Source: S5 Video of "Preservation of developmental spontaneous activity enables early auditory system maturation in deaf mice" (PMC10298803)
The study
The authors delete connexin 26 (Cx26, gene Gjb2), a gap junction protein, from the supporting cells of the mouse cochlear sensory epithelium. Mutations in this gene are a common cause of congenital deafness. They then examine activity in the cochlea and in auditory brain centres before and after hearing onset.

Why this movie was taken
It compares sound-evoked activity in the auditory cortex at postnatal day 21 (P21), after the ear canals have opened. Left: control (Gjb2fl/fl;Snap25-T2A-GCaMP6s). Right: Cx26 cKO (Tecta-Cre;Gjb2fl/fl;Snap25-T2A-GCaMP6s). Neurons express the calcium sensor GCaMP6s, which brightens when calcium rises. Awake, head-fixed mice were imaged by widefield epifluorescence through a cranial window. Amplitude-modulated tones of 3, 16 and 48 kHz were played for 1 s at 100 dB SPL. The frames show red, green and blue, probably one colour per tone; which colour is which is not stated. Images were taken at 10 Hz and play at 3 frames per second. The movie opens with a title card. No scale is given.

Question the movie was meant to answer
How do cortical responses to loud tones compare between control and Cx26 cKO mice at this age, in strength, location and spread?

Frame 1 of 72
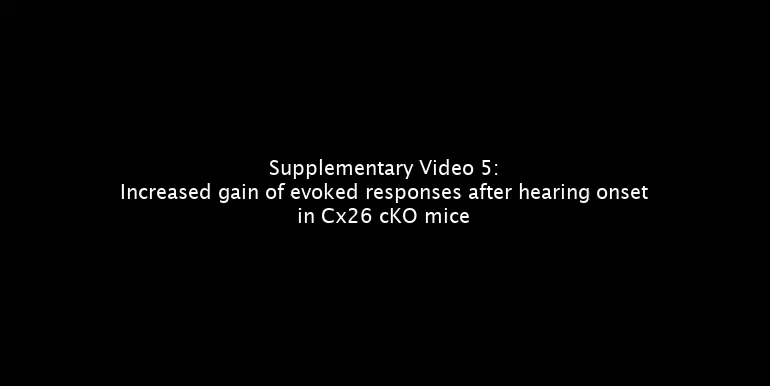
The system is the pathway from cochlea to auditory cortex in a young mouse that has only recently begun to hear. Hair cells along the cochlea turn sound into transmitter release onto spiral ganglion neurons, and each place is tuned to its own frequency. Brainstem, midbrain and thalamus keep that order, so in normal mice tones of different pitch activate separate patches of auditory cortex. Around the hair cells, supporting cells are coupled by gap junctions containing Cx26, which share ions and metabolites. From other work, losing Cx26 disrupts maturation of the organ of Corti and raises hearing thresholds.

Tecta-Cre removes Cx26 from the supporting cells, so the cortical neurons probably keep their own genes intact and any cortical difference would begin with altered cochlear input. Loud tones at 3, 16 and 48 kHz test whether a weakened ear still drives the cortex, and whether central circuits have compensated by amplifying what reaches them. GCaMP6s will report pooled calcium in many neurons and their processes, a slow proxy for spiking.

No tissue is visible yet: this frame is a title card, so neither cortex's resting state can be judged. Its "increased gain" is the authors' conclusion, still to be tested against the responses.

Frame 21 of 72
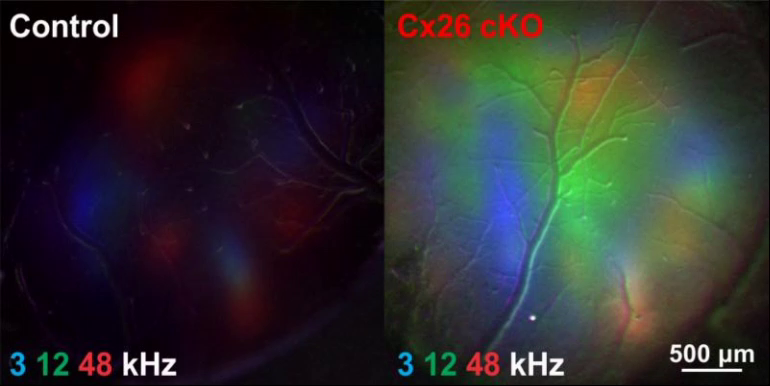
Loud tones recruit far more cortex in the Cx26 cKO than in the control in this first picture of the responses. It follows straight after the title and carries the tone key and scale, so it is probably a labelled overview and says nothing yet about timing. In the control, calcium is raised in small, separate patches, with 3 and 48 kHz clearest and 12 kHz faint. Each tone has more than one patch, as expected if several auditory fields each hold a frequency map; at least four are known in mice (PMC6928164). In the cKO, 3 and 48 kHz still have separate hotspots, so some tonotopy survives, but the 12 kHz response is strong and spreads well over a millimetre between them.

Deleting Cx26 therefore has not silenced this pathway to loud sound. Central neurons deprived of normal input have probably raised their excitability or lost inhibition, so surviving cochlear drive is amplified and spreads. The pale general rise and sharp vessel edges suggest that scattered light, arousal or movement adds to the signal, and one picture cannot separate these.

The on-screen key labels the middle tone 12 kHz, where the background says 16.

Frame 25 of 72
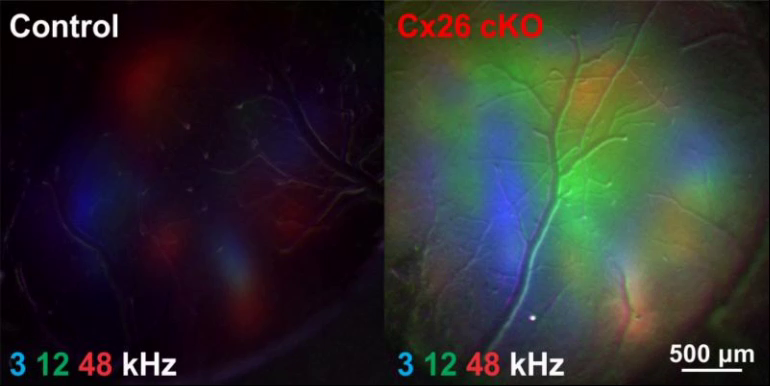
Neither cortex can be followed in time yet, because this is the same picture held on screen: the control's small separate patches and the Cx26 cKO's broad 12 kHz response, with 3 and 48 kHz hotspots beside it, do not change at all. Living cortex imaged at 10 Hz would fluctuate from one image to the next. The picture therefore shows where and how widely each tone raised calcium, but not sustained firing, and says nothing about how fast either response rises or decays.

The tones were probably played separately and overlaid. Where signals overlap in the cKO, the same tissue would then be answering more than one frequency, consistent with broadened tuning, rather than with simultaneous activation by all three tones.

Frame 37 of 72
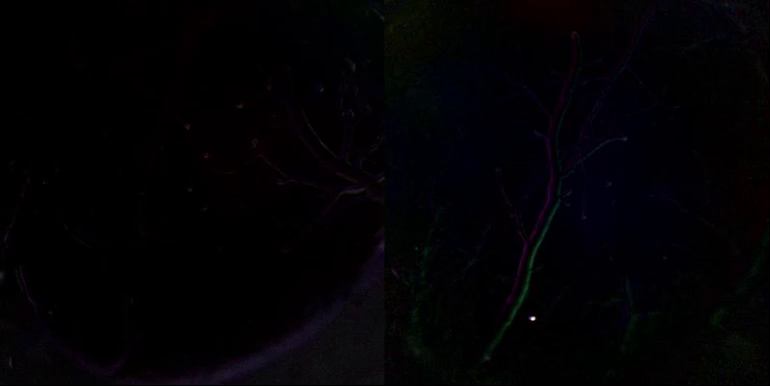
Both cortices are now close to rest, with none of the evoked patches seen before. This is probably the baseline before the tones, not recovery after them. The response pictures stayed the same until they gave way to near-darkness and the labels vanished together, as expected if a held summary image was replaced by the start of the recording.

The quiet cKO suggests that its broad signal is evoked by sound rather than constantly raised. If the images show change from baseline, however, a higher steady firing rate would be subtracted out, so resting excitability cannot be compared. A very faint, diffuse signal in the 3 kHz trials lies over central cKO cortex, perhaps ongoing spontaneous activity, but it is too weak to interpret. Paired fringes along the vessels probably reflect slight brain movement between trials.

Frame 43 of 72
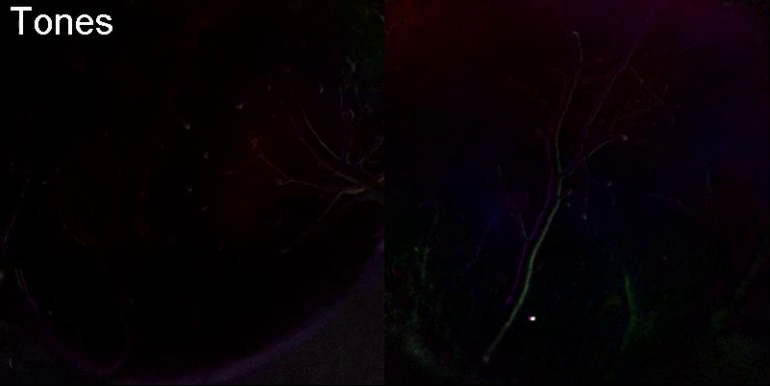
Both cortices show faint ongoing activity before the sound, and the cKO is now probably beginning its response to it. The tone label appears one image before this frame, confirming that the previous frame was baseline. Before the label, the control develops broad, weak calcium signals in the 48 kHz trials, strongest beside the branching vessels. In the cKO, the central signal in the 3 kHz trials fades while a signal at the window's edge grows. These changes precede the tones, so they probably reflect spontaneous cortical activity or arousal, with some contribution from movement or blood flow. All are so weak that both cortices remain close to rest.

One image after the label, a small 3 kHz focus emerges beside the main cKO vessel, as expected if thalamic input has just recruited a tuned patch. The wider brightening from the cKO's edge jumps too, but it began earlier, so it is not purely evoked. No clear tone-locked patch is visible in the control.

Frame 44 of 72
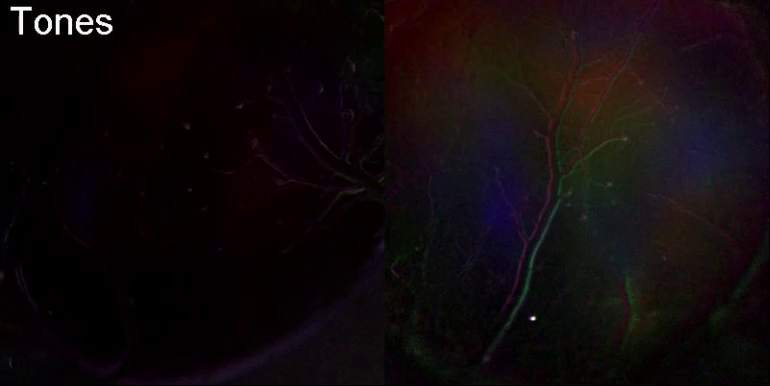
The tones have now recruited tuned cortex in both mice, more strongly in the Cx26 cKO, about 0.2 s after the label and nearly all within one 0.1 s image. The 3 kHz focus beside the main vessel strengthens, supporting its reading as evoked, and a second 3 kHz patch appears on the vessel's other side. A 48 kHz focus emerges near the upper branches, and a diffuse 12 kHz signal fills much of the cortex between them. Paired low-frequency patches around a high-frequency region would fit the mirror-image maps of the primary and anterior auditory fields known in mice, so this ordering has probably survived the altered cochlear input.

The control begins at the same time, with a faint 3 kHz focus far from its vessels and an equally faint 48 kHz patch near the window's upper edge; it shows no 12 kHz response yet. Cortical spikes follow sound within tens of milliseconds, but GCaMP6s rises more slowly, so both responses are probably still climbing. The stronger cKO rise fits central amplification, though the general brightening that accompanies it may include scattered light or arousal.

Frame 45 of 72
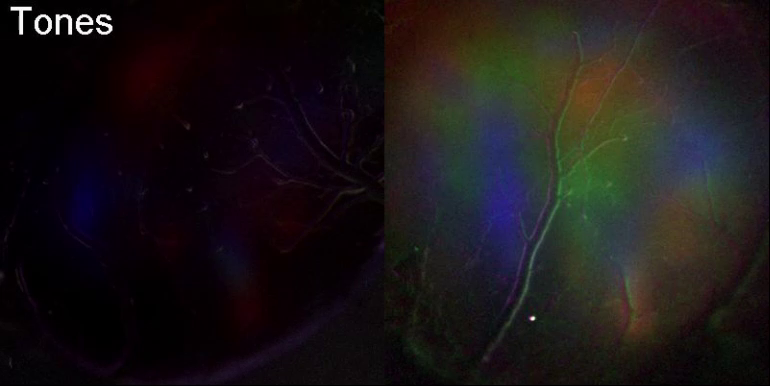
Both cortices are now climbing through their tone responses, about 0.3 s after the label appeared, and the control shows clear tuned patches. Its 3 kHz focus far from the vessels strengthens, a second forms nearer the window's lower edge with a hint of 12 kHz, and separate 48 kHz patches emerge. The control pathway is therefore working too; its response is weaker and more confined, and much of the tissue between patches stays dark.

In the Cx26 cKO, the diffuse 12 kHz signal gains a strong centre beside the main vessel, between the two 3 kHz patches, an ordered position that supports surviving tonotopy. It also overlaps the 48 kHz focus near the upper branches, so that tissue is answering both tones. Horizontal spread through less-inhibited cortex could produce this, but so could broader cochlear or thalamic input. The whole cKO window brightens as well, so arousal or blood flow may inflate the apparent spread.

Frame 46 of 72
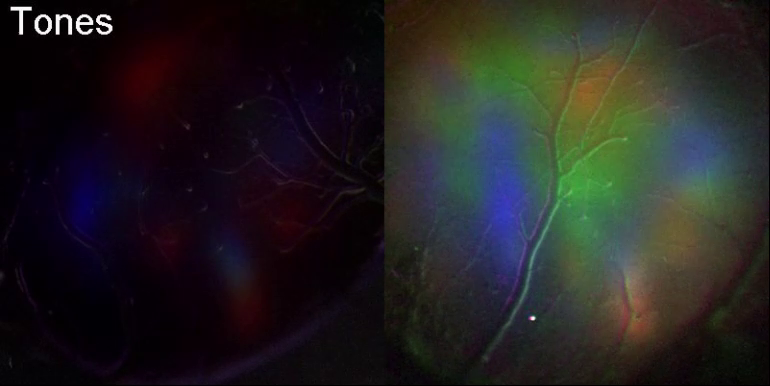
Both cortices are still building their responses about 0.4 s after the tone label, with the tones probably still sounding. The patches mostly strengthen in place rather than travel, so the ordered thalamic input that recruited them probably still fixes where activity centres, while continued firing and slow GCaMP6s kinetics add signal.

In the Cx26 cKO, the 12 kHz centre beside the main vessel and the elongated 3 kHz patch across from it gain most. The 48 kHz focus near the upper branches changes less and is increasingly overlapped by 12 kHz signal. Very loud tones excite broad stretches of even a normal cochlea, but the control hears the same level and stays patchy, so weaker cortical inhibition or higher gain remains plausible.

The control's rise is smaller: its 48 kHz patches strengthen, and near the window's lower edge one lies directly beside overlapping 3 and 12 kHz signal, a compact tonotopic sequence. General brightening and sharper vessels in the cKO still caution against reading all its spread as neuronal.

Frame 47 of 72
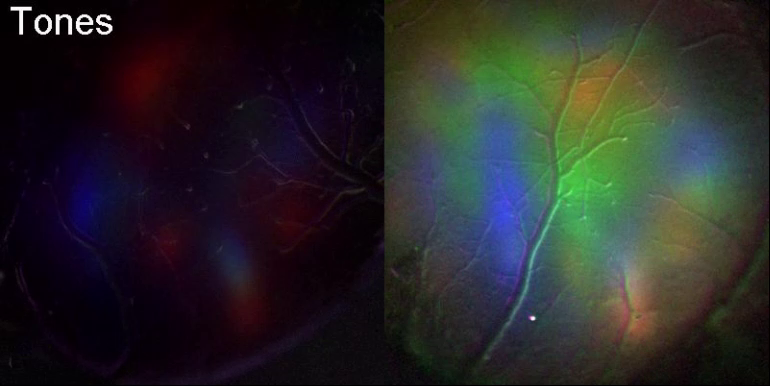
Both cortices are still climbing about 0.5 s after the tone label, and they differ in size and spread more than in timing. In the control, the main 3 kHz focus and all the 48 kHz patches strengthen again, and a weak 12 kHz signal appears beside that 3 kHz focus as well as near the window's lower edge. Nothing there has yet adapted enough to halt the calcium rise.

In the cKO, 12 kHz gains strongly at its centre beside the main vessel and in tissue toward the upper branches, and the elongated 3 kHz patch grows too, while the upper 48 kHz focus and the 3 kHz patch across the vessel are slowing. Some cKO patches are therefore levelling off while the control is still rising, so prolonged firing is not needed to explain the larger response. A steeper and wider initial drive fits better: at half its own maximum, the 12 kHz response covers about 56% of the central cortex in the cKO but only about 3% in the control. Higher gain, weaker inhibition or broader cochlear input could each produce that. The whole cKO window also brightens, so scattered light or arousal could account for part of the spread.

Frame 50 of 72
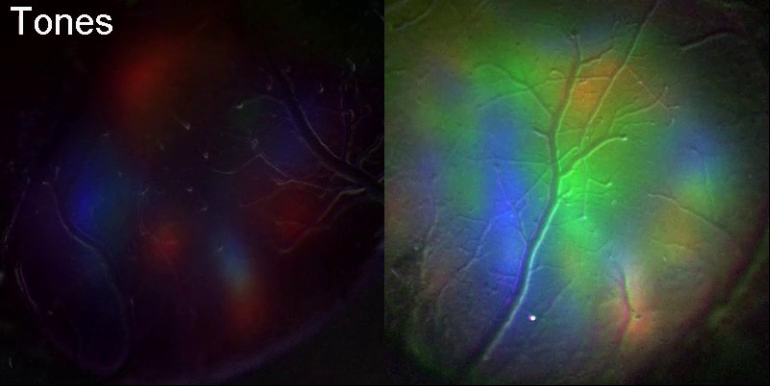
Late in the tone, about 0.8 s after the label, both cortices are reaching their plateaus together. In the control, the 3 kHz foci level off, the upper and middle 48 kHz patches still gain a little, and weak 12 kHz activity beside the main 3 kHz focus keeps building. In the cKO, the 48 kHz foci are flat and the 3 kHz patch across the vessel starts to slip. Onset firing has probably given way in both genotypes to weaker sustained firing, with GCaMP6s averaging over hundreds of milliseconds.

One part of the cKO cortex is slower. The 12 kHz signal strengthens and lengthens toward the lower end of the main vessel, and a 3 kHz haze grows around the same stretch, while the upper cortex hardly changes. Lateral cortical spread, or a field there with slower responses, could produce this lag. Tissue away from the patches is also bright, and light from deep sources can scatter across millimetres of cortical surface (PMC7647397), so not all of it need be active.

The hotspots keep their order, so the excess drive widens each tuned zone without erasing the map.

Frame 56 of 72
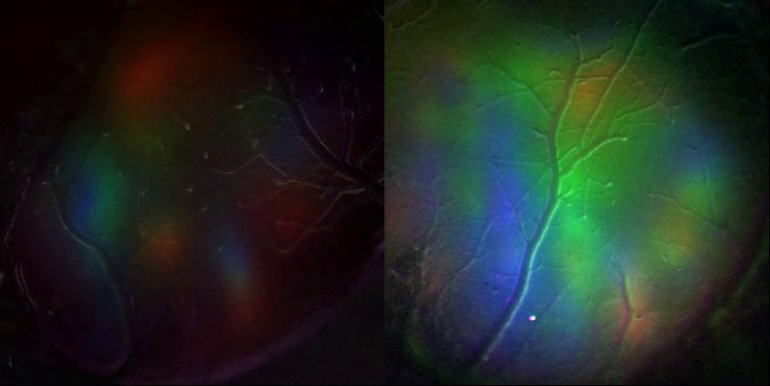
The tones have now ended and the cKO cortex begins to relax, unevenly: the label lasts 11 images, matching a 1 s tone at 10 Hz, and about 0.4 s has passed since. The upper cortex leads, with the 48 kHz focus and the upper part of the elongated 3 kHz patch losing about a quarter of their signal. The lower end of the main vessel holds its 12 and 3 kHz signal, so the strongest 12 kHz tissue now lies about 0.35 mm further down the vessel. Unequal decay of neighbouring tissue explains this without a travelling wave. GCaMP6s clears slowly, so the tail does not require continued firing, although recurrent activity could prolong it in the lower cortex.

In the control, the 3 kHz patches lose a fifth or more, the 48 kHz patches only a little. The 12 kHz signal beside the main 3 kHz focus, which crept up during the tone, jumps over the last two images until it rivals the tone-evoked patches. Its step begins 0.2–0.3 s after the label goes, close to the lag between the label's appearance and the first responses. That timing fits an offset response, known in mouse auditory cortex (PMC6610078), better than chance spontaneous activity, though one recording cannot exclude it.

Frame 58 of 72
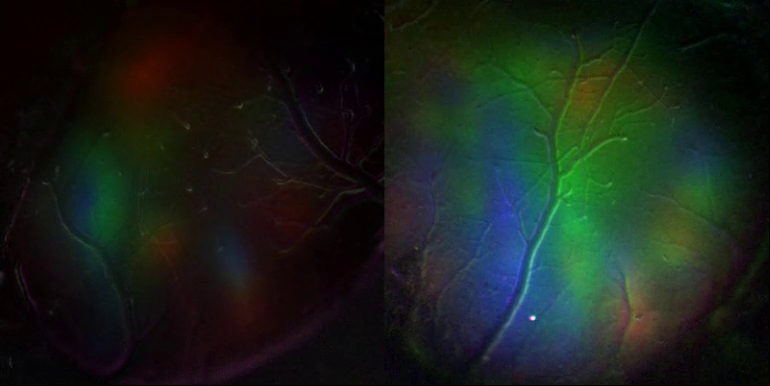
The cKO cortex is now clearly relaxing, about 0.6 s after the tones ended. Even its 12 kHz centre beside the main vessel dims, having resisted the first phase of decay. The 3 and 48 kHz foci and the haze between them fade too, step by step over these 0.2 s, while the 3 kHz haze around the lower vessel lags behind. Firing has therefore probably fallen well below its level during the tone, while GCaMP6s, whose half-decay in other mouse lines averages about 0.4–0.65 s (PMC4177405), carries much of the remaining signal. No wave moves outward and no area reignites, so nothing here suggests self-sustaining, seizure-like activity.

In the control, the 48 and 3 kHz patches fall by a tenth or more, but the 12 kHz signal beside the main 3 kHz focus reaches its peak and extends weakly along the vessel below it. Lasting over several images, it is not one-image noise. A tone-offset response remains the simplest reading, with spontaneous activity still possible.

The cKO still outshines the control, but it began from a much higher peak, so this alone does not show slower recovery.

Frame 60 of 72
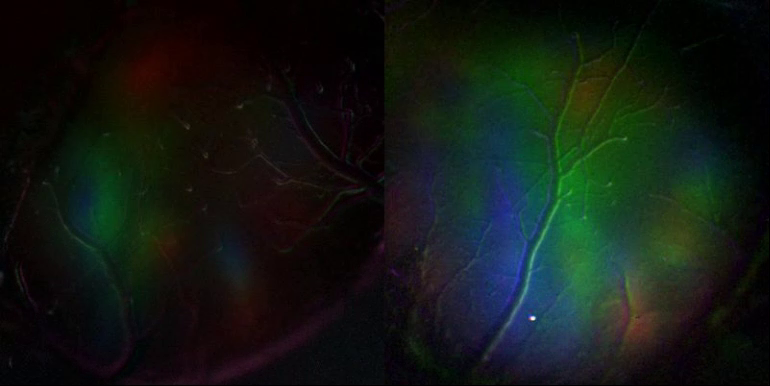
The Cx26 cKO cortex continues to relax, about 0.8 s after the tones ended, and the control is fading more clearly too. In the cKO, the 12 kHz centre beside the main vessel, the 3 kHz patch across from it and the 48 kHz focus near the upper branches all dim over two steps, fastest in the upper cortex and slowest around the lower end of the main vessel. The pale haze between them thins as well, so the ordered hotspots remain legible as the total signal falls. This fits neurons clearing calcium after most evoked firing has stopped, though lingering firing could be holding up the slower lower region.

In the control, the 48 kHz patches lose signal, most obviously the weak one beside the branching vessels. The 12 kHz signal next to the main 3 kHz focus falls only about a tenth, half as fast as its neighbours, and its weak extension along the vessel below is still rising slightly. That extension favours continuing activity in cortex around the first site, although residual GCaMP6s fluorescence could account for much of the focus itself.

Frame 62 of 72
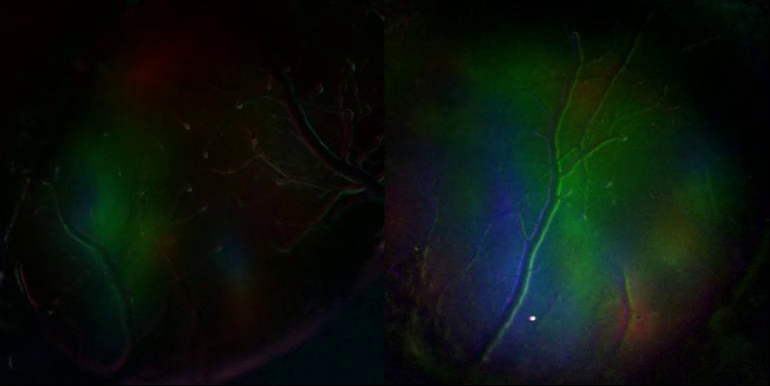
The Cx26 cKO cortex keeps relaxing about 1 s after the tones ended, losing calcium signal at different rates in different places. The 12 kHz centre beside the main vessel, the 3 kHz patch across from it and the haze toward the window's far side all dim stepwise, while the lower 48 kHz patch and the 3 kHz signal around the lower vessel stay visible. The tonotopic order therefore outlasts the evoked peak, as expected if recruited neurons clear calcium locally rather than passing activity to neighbours. Fine vessel outlines fade along with the haze; they are seen against the glowing tissue, so this alone does not separate a neuronal from a vascular source.

In the control, the 48 kHz patches and main 3 kHz focus lose about a third, but the 12 kHz signal beside that focus loses only about a sixth. Its bright region now reaches further along the neighbouring vessel. A brief burst at tone offset followed by sensor decay would fade faster than this, so some continued firing is probably renewing it.

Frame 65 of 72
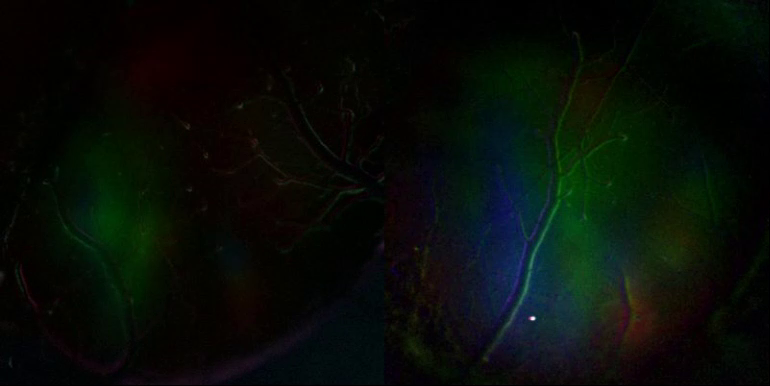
The Cx26 cKO cortex keeps returning toward rest about 1.3 s after the tones ended, its calcium falling gradually in every tuned zone. The 12 kHz centre beside the main vessel, the 3 kHz patch across from it and the signal toward the upper branches all dim, while the lower 48 kHz patch fades more slowly. This is probably still mostly clearance of calcium from GCaMP6s. The order of the patches survives, so the strong response leaves no spreading or rebound activity in the tuned cortex. A faint 12 kHz haze appears at the window's upper far rim, outside the patches, and is probably background activity or movement.

In the control, the main 3 kHz focus, the small 3 kHz patch near the window's lower edge and the 48 kHz patches sink close to background. The neighbouring 12 kHz signal falls only about a quarter, while the 3 kHz focus halves, and it now dominates as a band running along the vessel. The same sensor clears roughly twice as fast at the other sites, so residual fluorescence alone is unlikely. Continued firing after tone offset, or spontaneous or arousal-linked activity in the 12 kHz trials, fits better.

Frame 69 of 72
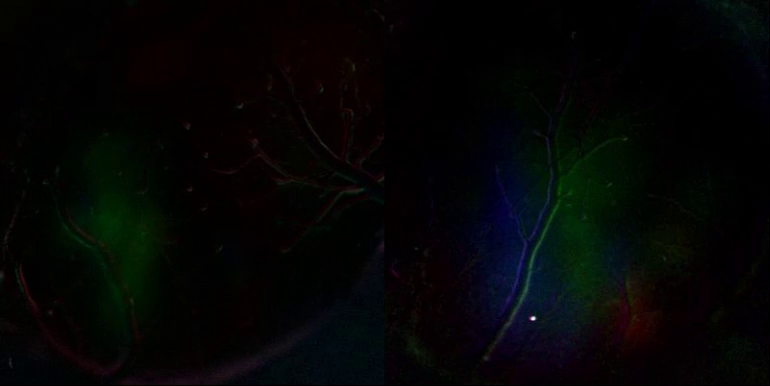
The Cx26 cKO cortex is nearly back to rest about 1.7 s after the tones ended, and its remaining calcium signal is confined to the lower cortex. The upper-branch region loses its 12 kHz signal and 48 kHz focus almost completely, while weak 12 kHz activity beside the main vessel, 3 kHz across from it and the lower 48 kHz patch remain. The upper and lower 48 kHz foci were equally strong during the tone, yet the upper one has faded about twice as fast. A weaker starting response therefore cannot explain the retreat; neurons in the lower region probably kept firing longer, or clear calcium more slowly. The surviving order shows again that the broad response was built on a tonotopic map.

In the control, the 3 kHz foci and lower 48 kHz patch are practically gone. The 12 kHz signal still dominates, but its upper part now dims faster than the part along the vessel below, so whatever firing renewed it is probably waning. My preference for renewed firing over residual fluorescence remains tentative.

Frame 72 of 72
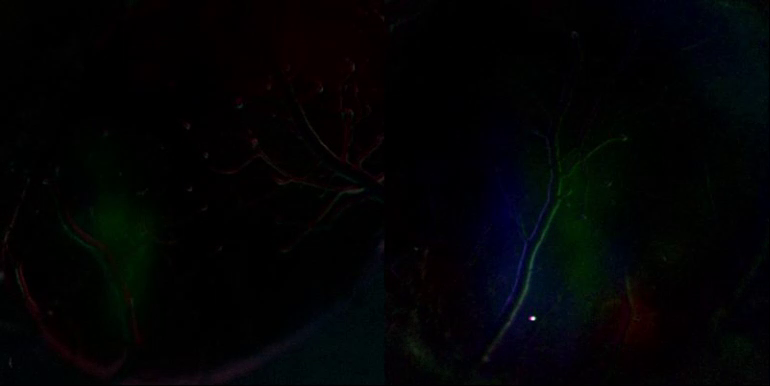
Both cortices end the recording close to rest, about 2 s after the tones, with the last calcium signal still sitting on tuned tissue. In the Cx26 cKO, weak 12 kHz activity beside the main vessel, 3 kHz across from it and the lower 48 kHz patch fade slowly in place. A faint, diffuse haze at the window's upper far edge, outside these patches, grows again. It is no stronger than the edge signal seen before the tones, so it is probably background activity, movement or blood flow and not rebound. The control's 12 kHz signal also keeps dimming, so whatever renewed it is ending.

Overall, loud tones drove stronger, wider responses in the cKO, most of all at 12 kHz, with a time course during the tone much like the control's and with the order of the frequency patches preserved. That supports central amplification of altered cochlear input, but the movie cannot show whether lost inhibition, stronger excitation or broader input causes it, and one example per genotype cannot establish its size.

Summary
Hair cells turn sound into spiral ganglion firing, which a frequency-ordered pathway carries to auditory cortex. Cx26 is deleted in cochlear supporting cells, so the cortical difference probably begins with altered cochlear input. The picture held through frames 21–36 is an overview, matching the average of frames 47–49. Before the tones (frames 37–41), both cortices showed only very weak background activity.

After tone onset (frame 42), patches appeared in both mice by about 0.2 s, strongly in the cKO and faintly in the control. Both then rose together: most tone-evoked patches reached 90% of their peak by frames 46–49, the control slightly later. The cKO response was larger and wider from the start, with 12 kHz activity filling the cortex between 3 and 48 kHz hotspots.

The tones ended after frame 52. Both responses then faded over 2 s, probably largely as GCaMP6s released calcium. The cKO's upper cortex cleared first and its lower cortex last. A control 12 kHz signal instead stepped up at frame 55. The cKO hotspots kept their order, without a travelling wave or rebound.

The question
Partly answered. In this pair, hotspot signal at frame 50 is about 2–2.5 times the control's at 3 and 48 kHz and nearly 6 times at 12 kHz. At half its own maximum, each response covers more of the central cortex in the cKO: about 23% against 11% at 3 kHz, 32% against 20% at 48 kHz, and 54% against 9% at 12 kHz. Location remains ordered: 3 and 48 kHz hotspots persist, with 12 kHz centred between the two 3 kHz patches and overlapping the upper 48 kHz focus (frame 47).

Brightening before the tones was only a few per cent of the peak, so it adds little. Scattered light, neuropil and arousal during the tone could still inflate the spread. The paper's two-photon movie, S6, also shows far more responding cells and neuropil in the cKO, supporting a neuronal source. One example per genotype, unknown display scaling and a single loud level limit conclusions. Increased central gain fits, but the movie does not measure cochlear output or separate gain from broader input. The on-screen key says 12 kHz, where the background says 16 kHz.

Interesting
1. The cKO excess is largest at 12 kHz (frames 44–52), partly because this control answers 12 kHz weakly during the tone. Amplification may depend on cochlear place, or this control may be unusual. Moderate confidence in the pattern here, low in the cause. Compare auditory-nerve thresholds and cortical level-response curves across many frequencies in several mice.

2. The cKO and control share a similar rise and plateau, but the lower cKO cortex lags: its 12 and 3 kHz signals peak near tone end (frames 54–55), and its 48 kHz focus decays about half as fast as an equally strong upper one (frames 58–66). A different auditory field or lingering recurrent firing could explain this. Good confidence in the timing, low in the cause. Map the fields with quiet tones, then record spikes from pyramidal and parvalbumin cells in each.

3. A control 12 kHz signal beside the main 3 kHz focus creeps up during the tone, then nearly doubles over frames 54–57, starting 0.2–0.3 s after tone end, close to the onset lag. It extends along a vessel and outlasts other patches. This fits an offset response, which other work finds in mouse auditory cortex (PMC6610078). The cKO shows no such step, though its large falling signal could hide one. Fairly sure it occurs, moderately that it is tone-locked. Vary tone duration, examine single trials and include silent trials.

